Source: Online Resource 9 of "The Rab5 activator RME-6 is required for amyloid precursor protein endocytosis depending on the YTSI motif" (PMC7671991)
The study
The authors ask which signals in the intracellular tail of APP, and which partner proteins, influence its uptake from the cell surface. They use antibody uptake assays in cultured mouse neuroblastoma (N2a) cells.

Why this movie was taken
It is one of the drug-treatment recordings of the live uptake assay. The label reads "APP WT plus Dynasore". Cells express wild-type human APP with an N-terminal (extracellular) myc tag and were treated with 80 µM Dynasore, a dynamin inhibitor, before and during the assay. Surface APP was labelled at 4 °C with an Alexa 488-conjugated anti-myc antibody (green), unbound antibody was washed off, and cells were warmed to 37 °C and filmed. Single-plane fluorescence microscopy, no z-stack; 1 min intervals over about 20 min; 20 frames, no printed clock. Single panel; scale bar 10 µm. A companion recording probably adds an inhibitor of the protease ADAM10; the label here names only Dynasore.

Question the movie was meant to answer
In the presence of Dynasore, where is the antibody-labelled APP signal over time, and do its distribution or intensity change?

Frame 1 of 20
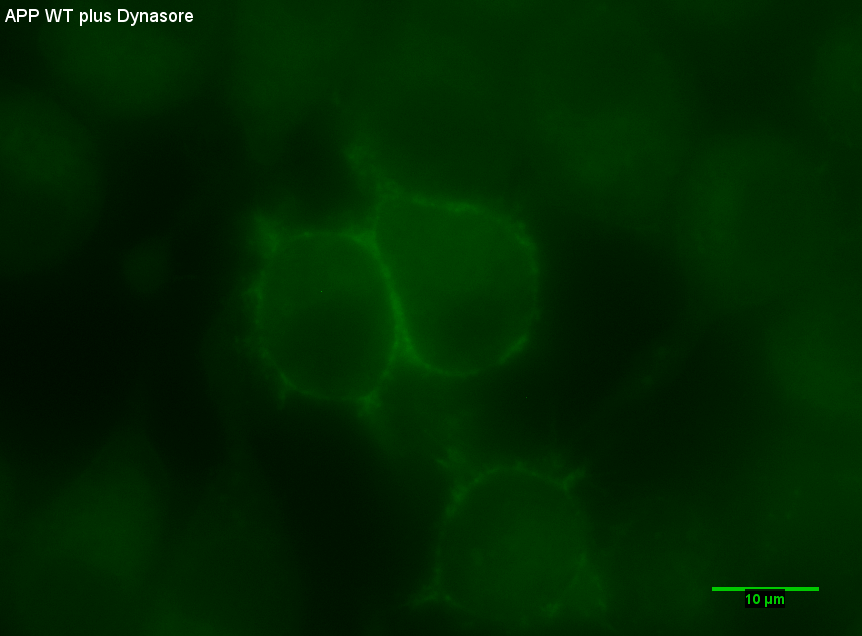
These mouse neuroblastoma cells display human APP, a single-pass membrane protein whose large extracellular domain carries the myc tag and whose short cytosolic tail carries sorting signals, including a YENPTY motif that binds endocytic adaptors. In other work, surface APP is largely gathered into clathrin-coated pits, cut free by dynamin and delivered to endosomes, where β-secretase can cleave it; APP that stays at the surface is exposed to α-secretases such as ADAM10, which shed its ectodomain. Dynasore inhibits dynamin's GTPase, so the experiment asks whether antibody-tagged APP remains on the membrane, enters by another route or leaves the cell.

At the start, labelled APP is still at the plasma membrane, as expected after binding in the cold. It outlines two touching cells and a third nearby, and extends into short surface protrusions. The line is strongest where the pair meet, probably because two membranes lie side by side there. The rim is uneven, which could reflect APP clusters or membrane folds. The paired cells show no distinct endosome-like puncta; their diffuse interior haze is probably out-of-focus surface label plus autofluorescence. The third cell already holds one faint round body about 1 µm across, and a neighbour beside it contains a few granules, so neither can be credited to uptake during the warming that follows. Surrounding cells lack a clear rim, so they may express little APP or lie out of focus.

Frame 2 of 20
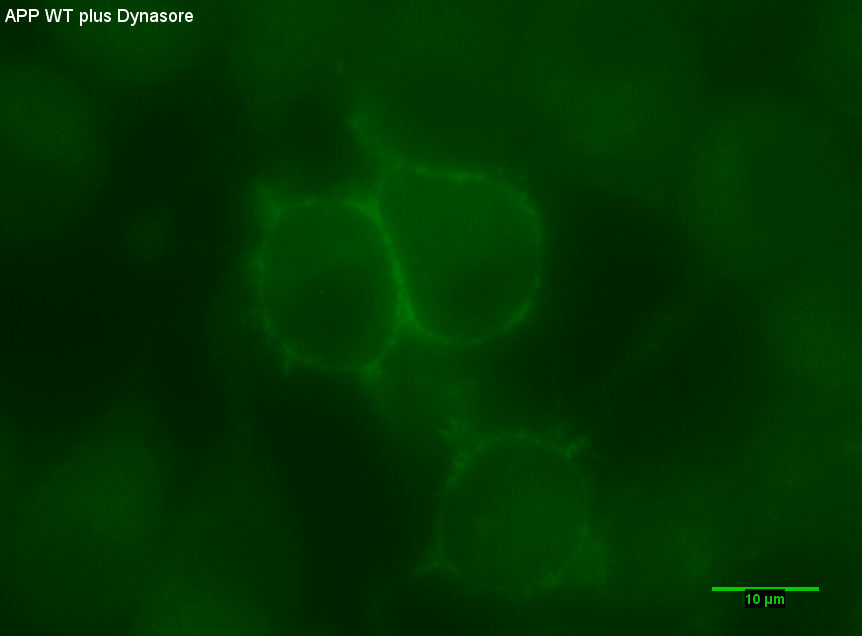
Labelled APP remains at the plasma membrane after the first minute. It still outlines all three cells and their short protrusions, with no distinct puncta inside. The stronger stretches of rim, including the contact between the paired cells and patches on the free edge of one of them, keep their places relative to the cells. This fits lasting membrane folds or APP-rich regions better than rapidly rearranging clusters.

The cells' interiors look slightly brighter, but so do the surrounding cells without a clear rim and the background, so this is not evidence of uptake. The whole group has also shifted together, which points to stage drift rather than migration.

Surface retention is what blocked dynamin would predict, since coated pits could form but not pinch off. One minute is too short to credit the drug, however: in other work a single coated pit takes roughly that long to mature, and endosomes need longer to fill visibly.

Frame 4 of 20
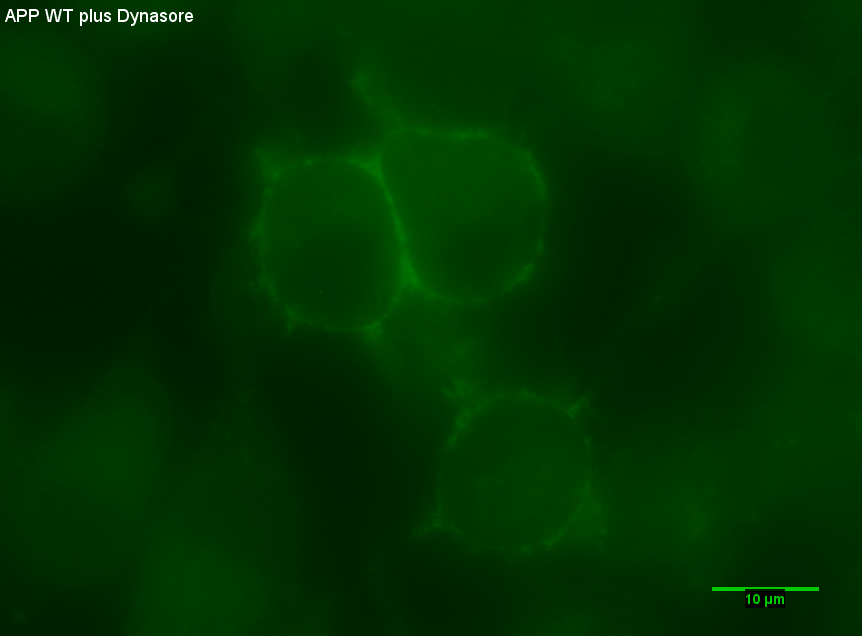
Antibody-tagged APP is still at the plasma membrane after about 3 minutes of warming. All three cells keep their labelled rims and protrusions, the contact between the pair remains strongest, and no endosome-like puncta have appeared beneath the membrane. The interior haze has faded slightly along with the cell-free background, so label is not building up inside.

The rim looks a little more beaded along the free edges, especially on the third cell. Those beads could be APP held in coated pits that cannot pinch off, but small membrane folds seen edge-on would look the same, and these images cannot resolve single pits. Most patches hold their places, but two on the outer edge of the smaller paired cell have slipped along the membrane by about 1 µm since the start. They move as whole patches, which suggests surface folds shifting, or a slanted ridge crossing a slowly changing focal plane, rather than APP molecules dispersing.

Several coated-pit lifetimes have now passed, so the absence of puncta fits blocked uptake somewhat better than before. It is still early, though, and faint endosomes could be lost in the haze.

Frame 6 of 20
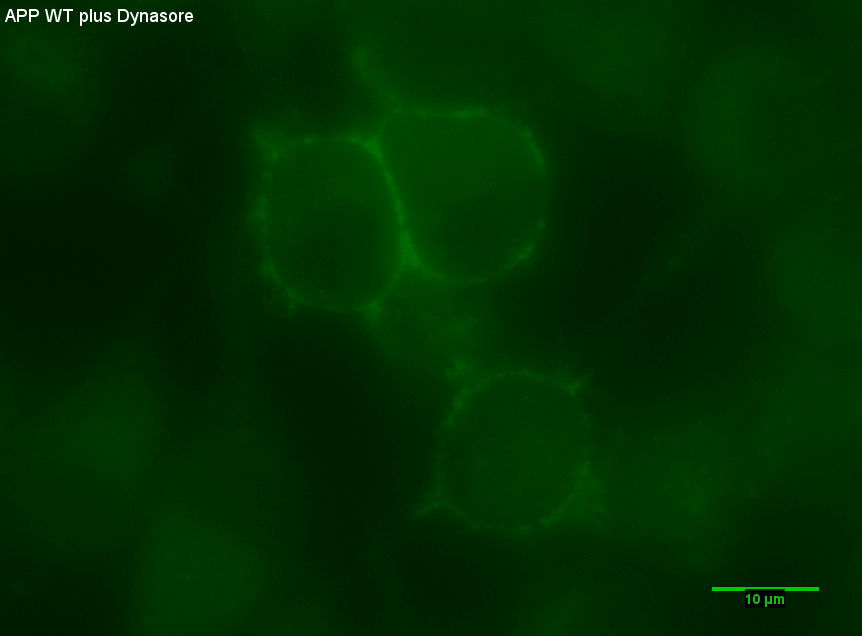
Tagged APP is still held at the cell surface about 5 minutes into warming. All three cells keep their labelled rims and protrusions, and the contact between the pair remains strongest. No puncta have gathered beneath the membrane; the pinpoint specks inside the cells are probably camera pixels, since the clearest one stays put while the cells drift past it.

The patches do not all keep their places. Two on the outer edge of the smaller paired cell have now slid a little over 1 µm along the membrane relative to the contact, while most others have moved less. Slow movement of actin-supported folds could carry the label, but a slow focus change across slanted folds would give the same sliding.

The signal has dimmed slightly, but the cell-free background has dimmed too, and the rim stands as far above the neighbouring interior as before. The loss is therefore mainly background haze rather than bleaching or removal of surface label. ADAM10 or a related sheddase releasing the tagged ectodomain should thin the rim, so substantial shedding is not evident, though a small loss could be hidden.

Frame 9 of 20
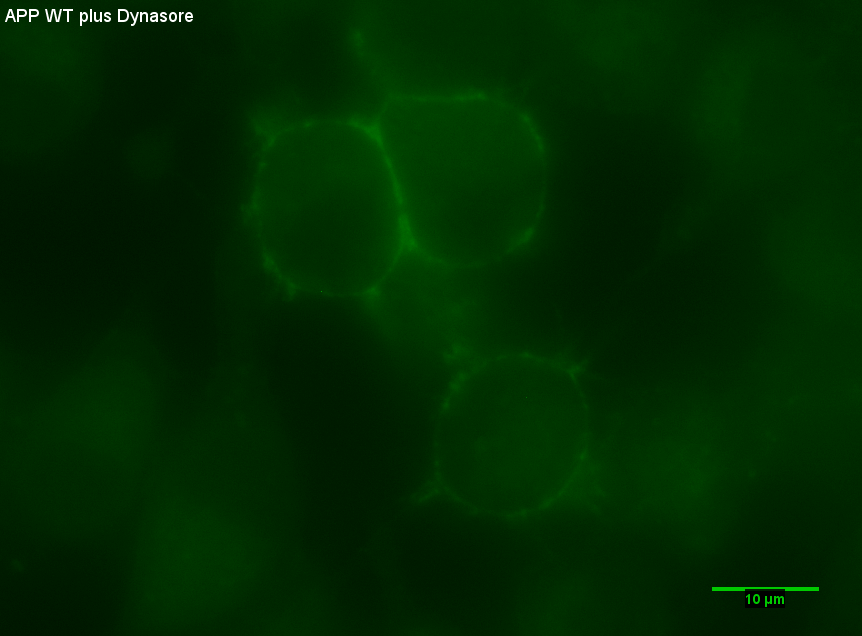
Labelled APP is still held at the plasma membrane after about 8 minutes at 37 °C. The rims and the strong contact between the paired cells persist, with no distinct puncta beneath them. In another cell line, most antibody-tagged APP had moved into intracellular puncta by 10 minutes, and a dominant-negative dynamin kept it at the surface (PMC1208872). In this study's untreated companion recording, internal puncta are faint by about 5 minutes and clear by 9. The absence here therefore supports blocked uptake more strongly, although the comparison is between single recordings. The third cell's faint round body was there before warming had time to act, so it is not a new endosome.

The smaller paired cell has moved its outer edge outward by roughly half a micrometre, and the patches there have now slid about 2 µm along it, with the protrusions standing out less. The other two cells' outlines have widened slightly as well. Slight swelling or rounding could take up surface folds, but a focal shift toward the cells' widest plane would affect all three together.

The field has dimmed, but the rim's brightness above the interior is unchanged, so there is no sign of substantial ectodomain shedding.

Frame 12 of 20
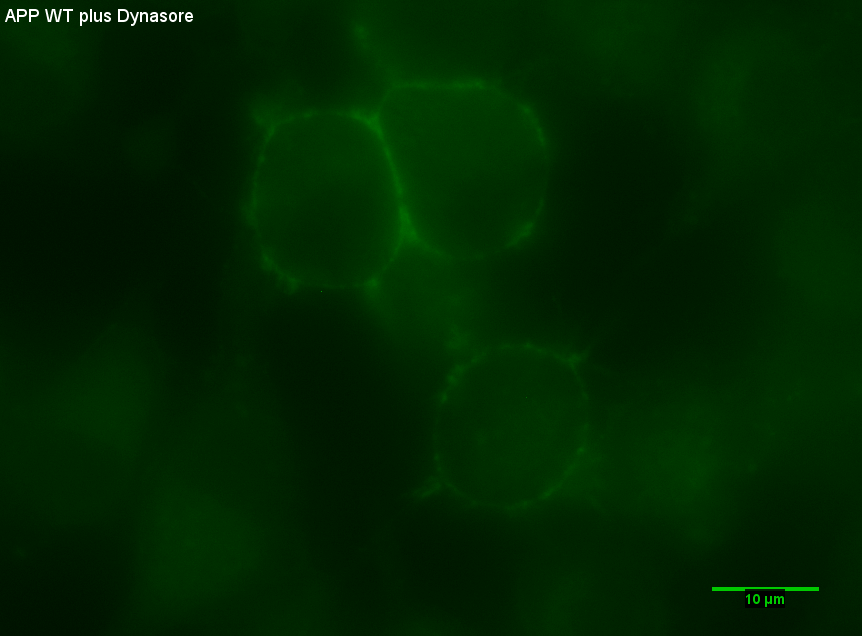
Tagged APP is still held at the plasma membrane about 11 minutes into warming, with no sign of a switch to endosomal delivery. All three cells keep their labelled rims, the contact between the pair is as strong as before relative to the interiors, and no distinct puncta have appeared beneath them. The third cell's faint mottling has not sharpened into endosomes.

The outlines are still widening slowly: the upper free edge of the larger paired cell has moved out by about a third of a micrometre since 8 minutes, and its partner has also widened a little. The sliding patches on that partner's outer edge have now travelled nearly 3 µm from where they began. Continued swelling, unfolding of surface membrane or a slow focus change could link these movements.

Weak stretches of the free edges are becoming harder to follow. Bleaching alone would not do this, because it should lower the contact by the same fraction and the contact has held. Stretching of the membrane, label shifting into neighbouring folds, a local change of focus or modest ADAM10-type shedding could each thin these stretches, and this recording alone cannot separate them.

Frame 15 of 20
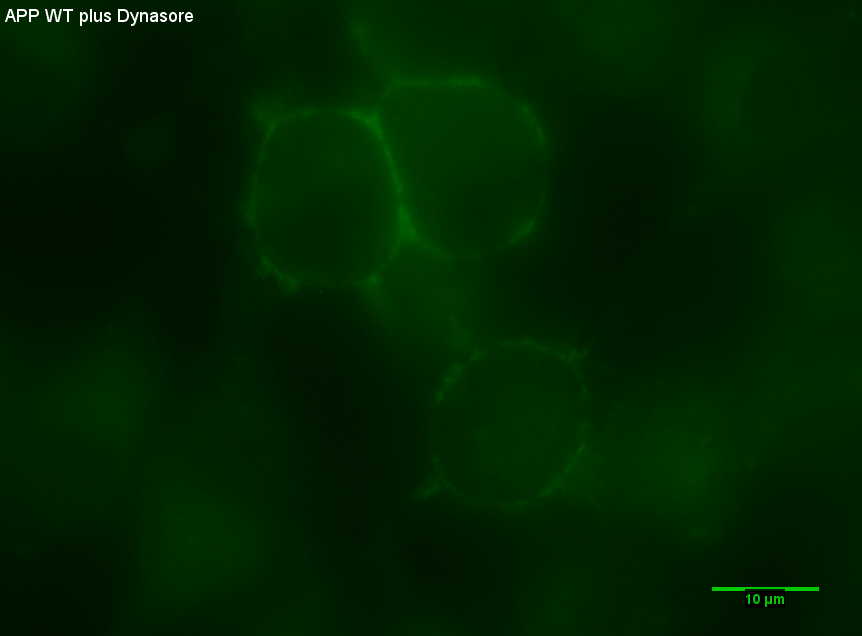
The APP tagged before warming is still at the plasma membrane after about 14 minutes. The rims, the contact between the paired cells and the main free-edge patches all persist, and no distinct endosomes have formed beneath them. The antibody marks only APP that was at the surface at the start, so newly delivered, unlabelled APP cannot be refilling this rim. Much of the original cohort must have stayed there, or gone in and come back quickly without filling visible endosomes.

The surface is not completely static. On the third cell, the labelled projection facing away from the pair has broadened from one point into two nubs, while fine spikes still extend from it. Small actin-driven movements of membrane folds could do this, but so could a slight focus change. The patches on the outer edge of the smaller paired cell have almost stopped sliding.

The haze has dimmed a little, but the rim above it is nearly unchanged apart from further thinning of the weakest stretches. There is still no clear sign of widespread shedding, though a slow loss could be hidden.

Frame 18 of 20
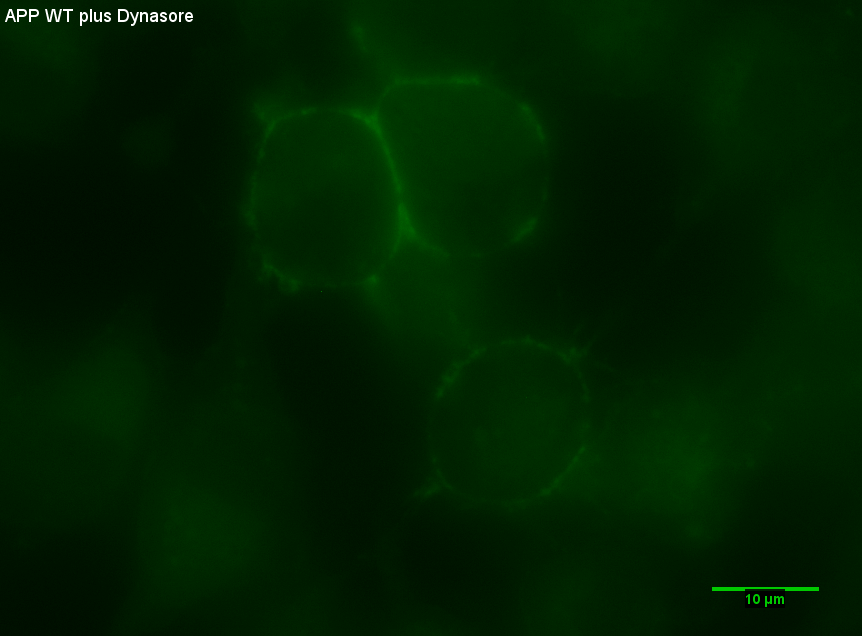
Antibody-tagged APP is still held at the plasma membrane about 17 minutes into warming, and its broad distribution has not visibly changed. The rims, the contact between the paired cells and the main free-edge patches persist, with no distinct endosomes beneath them. A few faint specks can just be made out in the third cell's interior, but they are far weaker than the endosome-like clusters in the untreated companion recording at this stage. There is still no clear sign of shedding from the stronger parts of the rim.

The lasting patches need not mean that APP is immobile. Single molecules could diffuse through them while membrane folds, which pack more surface into one spot, keep each patch bright.

On the third cell, the projection still ends in two nubs with fine spikes, so its earlier broadening has lasted. A small rearrangement of surface folds remains possible, as does a lasting shift of focus.

Sustained retention fits blocked dynamin. In other work, however, Dynasore also disturbs membrane cholesterol and actin (PMC4396812), so even a genuine drug effect would not prove that dynamin alone is responsible.

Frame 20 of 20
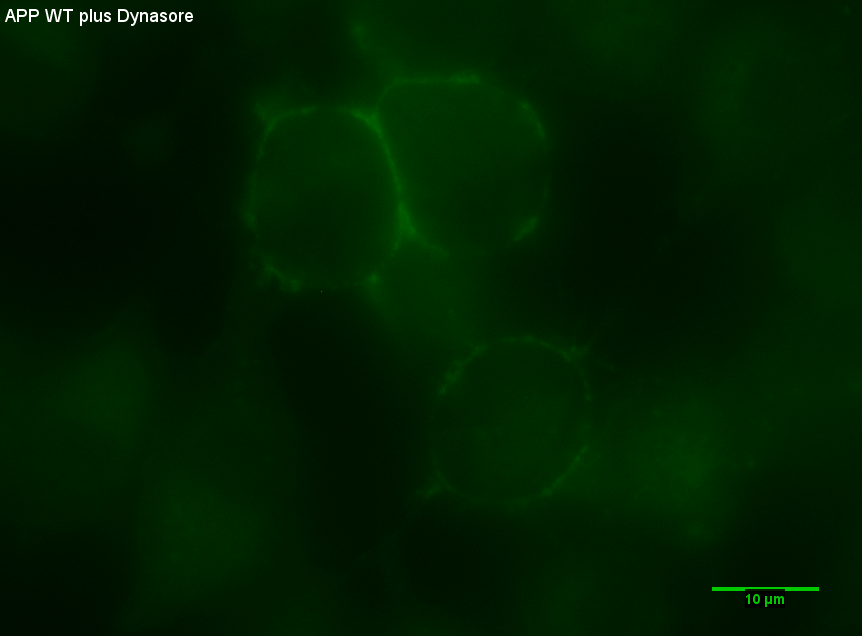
Antibody-tagged APP is still at the plasma membrane after about 19 minutes of warming, so the movie ends with surface retention and no clear delivery to endosomes. The contact between the paired cells, the main free-edge patches and the third cell's spikes persist, with no distinct puncta beneath them. The weakest stretches of rim have faded further, leaving gaps on the third cell and along the lower edges of the paired cells.

Bleaching is a poor explanation for the gaps, because the contact and strongest patches have barely faded above the haze. Membrane stretching as the outlines widen, gathering of label into folds, a slight tilt in focus or local shedding fit better. In the companion recording with Dynasore plus an ADAM10 inhibitor, the rim also becomes patchy by the end, so ADAM10 activity is probably not required for gaps to form.

Blocked internalisation remains the simplest reading, and the untreated companion, where puncta fill the cells, supports attributing it to Dynasore. Single recordings cannot settle this, and some APP could have entered and recycled unseen. Judging how much APP is shed needs a measurement of ectodomain in the medium.

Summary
APP is a single-pass membrane protein whose fate depends on where it sits. In other work, adaptors bind its cytosolic tail and gather it into clathrin-coated pits, dynamin cuts these free, and APP reaches endosomes where β-secretase can act. APP left at the surface is exposed to sheddases such as ADAM10. Dynasore inhibits dynamin, so pits should form but fail to detach.

In three N2a cells, antibody-tagged APP began at the plasma membrane, on short protrusions and most strongly at the contact between the paired cells. It was still there at about 3, 8, 14 and 19 minutes, with no distinct endosome-like puncta beneath the membrane. Most patches kept their places, but those on the outer edge of the smaller paired cell slid 2 to 4 µm along it, mostly in the first 11 minutes. All three outlines widened gradually, by roughly 8 to 15% in area after the first minute. Background haze fell steadily, while the contact held its brightness above the haze. Weak stretches of free edge thinned slowly and ended as gaps.

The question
With Dynasore present, labelled APP stays mainly at the plasma membrane for about 19 minutes. Its broad distribution hardly changes. Most of the apparent dimming is background; above the haze, the contact is steady, free edges lose up to about a fifth, and the weakest stretches lose half or more. The movie answers the location part clearly for these three cells: frame 1 gives the starting pattern, frames 9 and 15 show retention beyond the usual time for endosome filling, and frame 20 shows the persisting contact and the gaps. In the untreated companion recording, internal puncta are clear by 9 minutes and the rim weakens, which supports a Dynasore effect, although these are single recordings. Bleaching would not spare the contact, so the selective thinning reflects stretching, moving folds, focus or shedding, which are not separated. Faint endosomes or rapid recycling could be missed.

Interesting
First, APP is strongest where the paired cells touch, in every frame, and that line does not fade while weak free edges do. Two adjacent membranes may explain the brightness, but APP can bind APP on neighbouring cells in other work (PMC4253958). I am sure of the signal, unsure of enrichment or protection. A membrane dye would correct for doubling, and pairing expressing with non-expressing cells would test binding across the contact.

Second, bright patches on free edges last about 19 minutes, yet some slide by micrometres as whole units. They could be membrane folds, groups of stalled coated pits or APP cross-linked by the bivalent antibody; a focus change across slanted folds could mimic sliding. Persistence is clear; the cause is not. Clathrin and membrane markers, monovalent Fab fragments, z-stacks and photobleaching recovery would distinguish them.

Third, all three outlines widen while weak stretches of rim thin. Swelling that unfolds and stretches the membrane could link the two, but drift of focus toward the widest plane could also enlarge the outlines. Some cells in the untreated recording widen too, so this need not be a drug effect. The recording with Dynasore plus an ADAM10 inhibitor also ends with gaps, which makes ADAM10 shedding an unlikely sole cause. My confidence in a biological cause is low. Z-stacks, a volume marker and a co-imaged membrane dye would test it.

